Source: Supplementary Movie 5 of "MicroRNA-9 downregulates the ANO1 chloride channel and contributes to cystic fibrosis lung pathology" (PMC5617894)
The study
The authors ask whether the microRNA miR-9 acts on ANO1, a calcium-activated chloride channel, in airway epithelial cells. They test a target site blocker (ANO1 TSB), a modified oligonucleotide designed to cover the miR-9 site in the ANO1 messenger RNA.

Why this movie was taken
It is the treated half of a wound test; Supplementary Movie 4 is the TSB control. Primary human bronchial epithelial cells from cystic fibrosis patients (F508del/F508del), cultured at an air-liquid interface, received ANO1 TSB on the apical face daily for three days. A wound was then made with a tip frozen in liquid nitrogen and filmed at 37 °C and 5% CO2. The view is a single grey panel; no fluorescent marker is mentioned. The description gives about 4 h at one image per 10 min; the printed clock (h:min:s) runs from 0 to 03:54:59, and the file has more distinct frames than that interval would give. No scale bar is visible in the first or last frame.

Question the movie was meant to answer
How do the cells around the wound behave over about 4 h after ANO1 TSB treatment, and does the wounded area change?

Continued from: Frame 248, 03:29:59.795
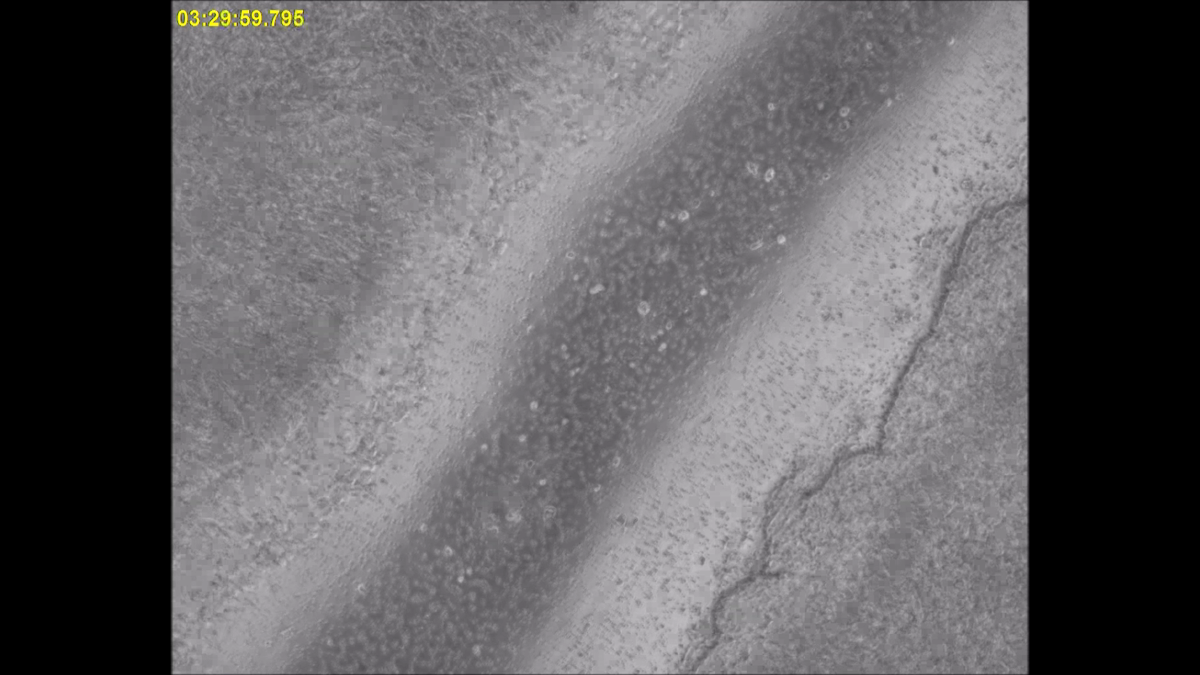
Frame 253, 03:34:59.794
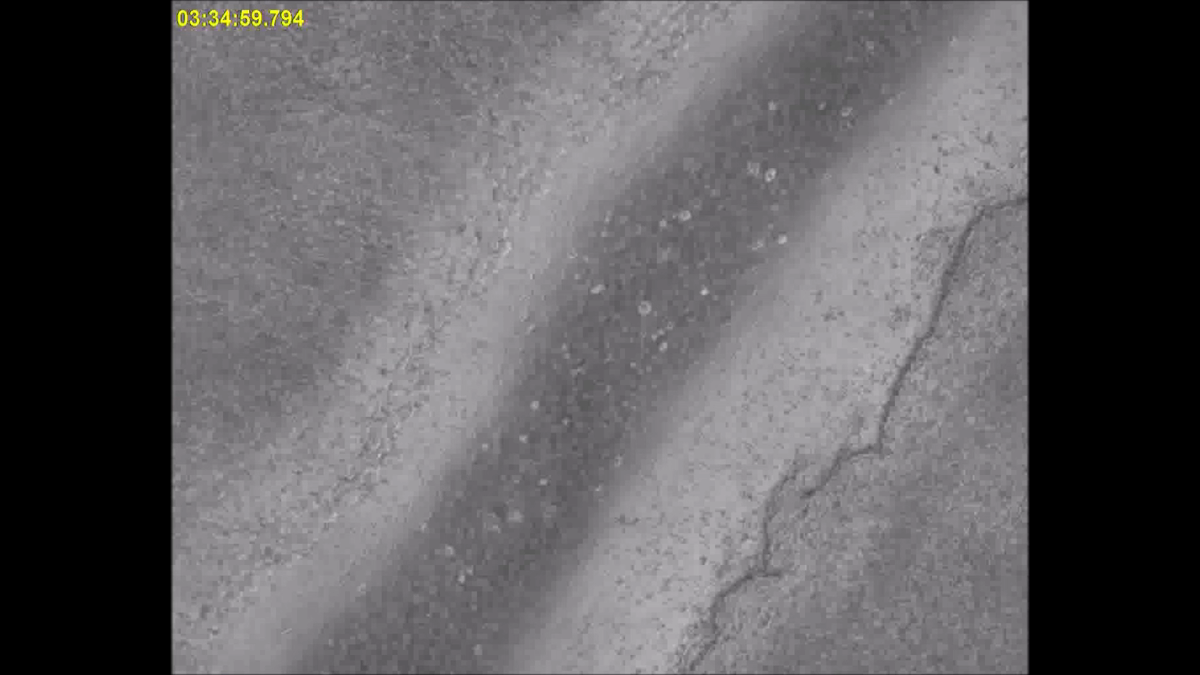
The epithelium advances slightly again on both sides. The sheet behind the broken margin gains about 2–3 µm in five minutes and the lowest bulge of the sharp border just under 2 µm, while the upper and notch corners hold within the detection limit and floor specks shift barely at all. The steps are small, but they repeat those of the previous five minutes, as expected of steady creep. The short crease beside the bulge has not lengthened, so nothing shows marginal cells wrinkling the sheet further there.

Across the gap, the rounded profiles of the broken margin again look like a narrower, lobed row running along the wound. The change in its width is more likely due to focus than to cells joining into a leading edge, because the sheet behind has moved only a few micrometres.

The pores vanish from the central strip as fine detail is lost everywhere, including in the intact sheet, while the larger specks remain visible and fixed. Cells have therefore not visibly covered the central filter, and the wound remains mostly open.

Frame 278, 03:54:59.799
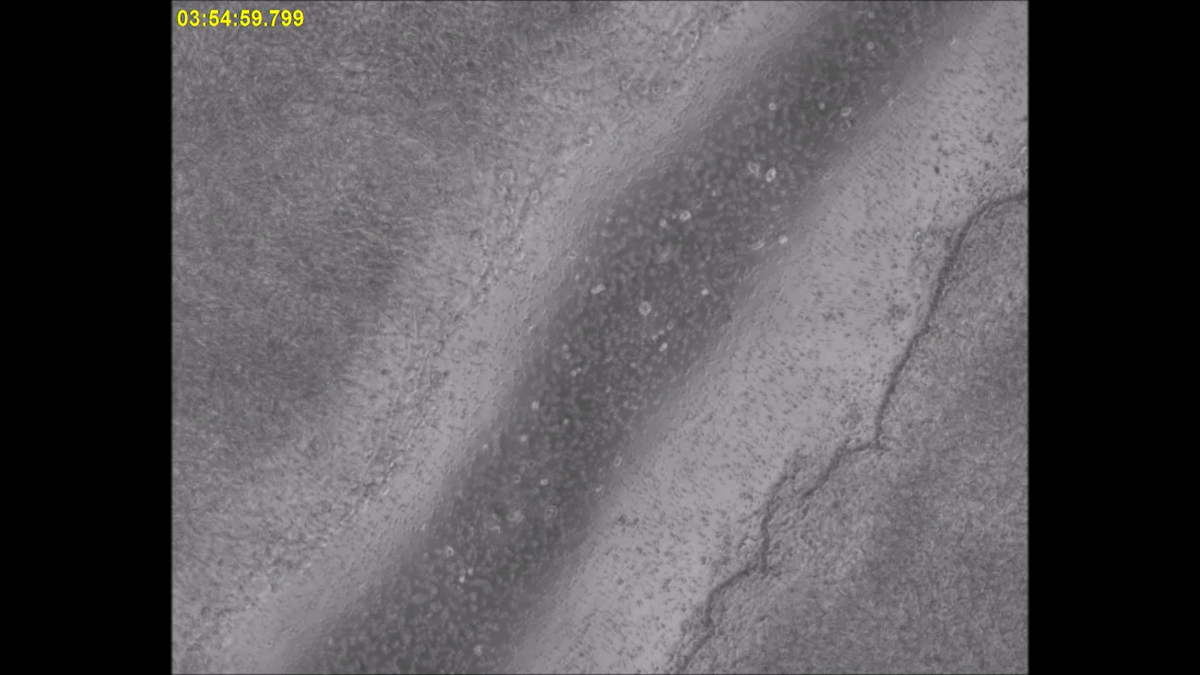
The epithelium is still advancing from both sides as filming ends. On the broken side the intact sheet gains about 6–10 µm in 20 minutes, and the lobed row becomes a finer, more continuous line that has moved past a dark spot fixed to the filter. Focus and image detail affect how that line looks, but the shared movement of sheet and edge supports migration. Streaks behind it point toward the wound, as in cells stretched along their direction of travel.

The sharply bordered side now moves along most of its length: the upper corner and the long border below it gain about 3–5 µm, the notch about 3 and the lowest bulge about 6. The upper corner becomes rounder, as tension along the edge could produce, so the pull is no longer confined to the bulge. The textured patch ahead of the upper border remains, perhaps cells flattening in front of the thick sheet. Marginal cells probably pull on the filter while junctions keep the border continuous; movement this late is hard to explain by elastic recoil.

Pits and broadened pores still show in the wound floor. Repair is far from closure, and only the control can show whether the blocker speeds it.

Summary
The bronchial epithelium is a junction-linked sheet on a porous filter. Freezing opened a gap nearly half a millimetre wide at 0 h (scale taken from the control movie, assuming the same magnification), leaving a sharp border on one side and a ragged margin on the other. Against fixed floor specks, both sides move inward from the first quarter hour, with no clear lag. The ragged side is faster: its intact sheet advances about 65–90 µm by 03:54 and its lobed edge about 85–120 µm, speeding up in the last hour. The sharp border advances as a continuous edge, about 65–70 µm at its lowest bulge but only about 15–30 µm along its upper stretch and notch; the upper stretch gains mostly after 02:15.

The advance comes in steps of only 1–3 µm per five minutes, and stage drift and focus changes hide it in single comparisons. A movement that lasts four hours and speeds up late favours crawling over elastic recoil. Marginal cells probably pull on the filter and tow neighbours through junctions; actin, junction proteins and ANO1 were not visible. Most of the gap remains open.

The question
The movie partly answers it. Both flanks move inward and the exposed area shrinks without closing. Comparing 0 h with 03:54:59, the distance between tissue margins falls by roughly a quarter at mid-wound and nearly a third near the lowest bulge; the uncertain outline of the ragged edge makes a fifth to a third a fair range. The darker strip narrows more, but liquid or shading may set its edges, so it should not be measured as the wound.

The control wound also closes from both flanks from the start: over the same time its two sheets together move about 100–125 µm, against about 85–160 µm here, depending on position. These ranges overlap and each is one wound, so the pair cannot show that ANO1 TSB speeds repair. That needs replicates and ANO1 measurements.

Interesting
1. The two margins repair differently: the ragged side advances behind lobed cells with wound-pointing streaks, the sharp side as a coherent border. On the ragged side, moving tissue texture overlies filter pits that stay fixed and visible, so a thin layer of cells probably slides over the filter, and visible pits do not prove bare filter. Confident of the asymmetry, unsure of the cause; thin survivors may crawl more easily than a thick, cut sheet. Test with live/dead dye, actin and basal-cell markers, and confocal depth. In another wounded air-liquid interface airway culture, basal cells lead the edge at 6 h and closure starts from scattered hot spots (PMC5581193).

2. The sharp border's lowest bulge outpaces its long upper stretch, with ridges and a crease beside it. The crease is there from the first frame, as the inner end of the lower border segment, so tearing probably left it; the ridges may still report tension. From about 03:05 a textured patch shows ahead of the upper border, perhaps flattened cells. Confident of the uneven advance, not of the tension or the patch. Test with laser cuts, phospho-myosin staining and myosin inhibition.

3. The darker strip narrows by almost half at mid-wound, mainly from the ragged side, following that tissue. The pale zones may be liquid menisci carried by the margins; a change in apical fluid volume, perhaps linked to chloride secretion, is another possibility. Low confidence. Test with fluorescent dextran in the surface liquid, confocal sections and an ANO1 inhibitor.

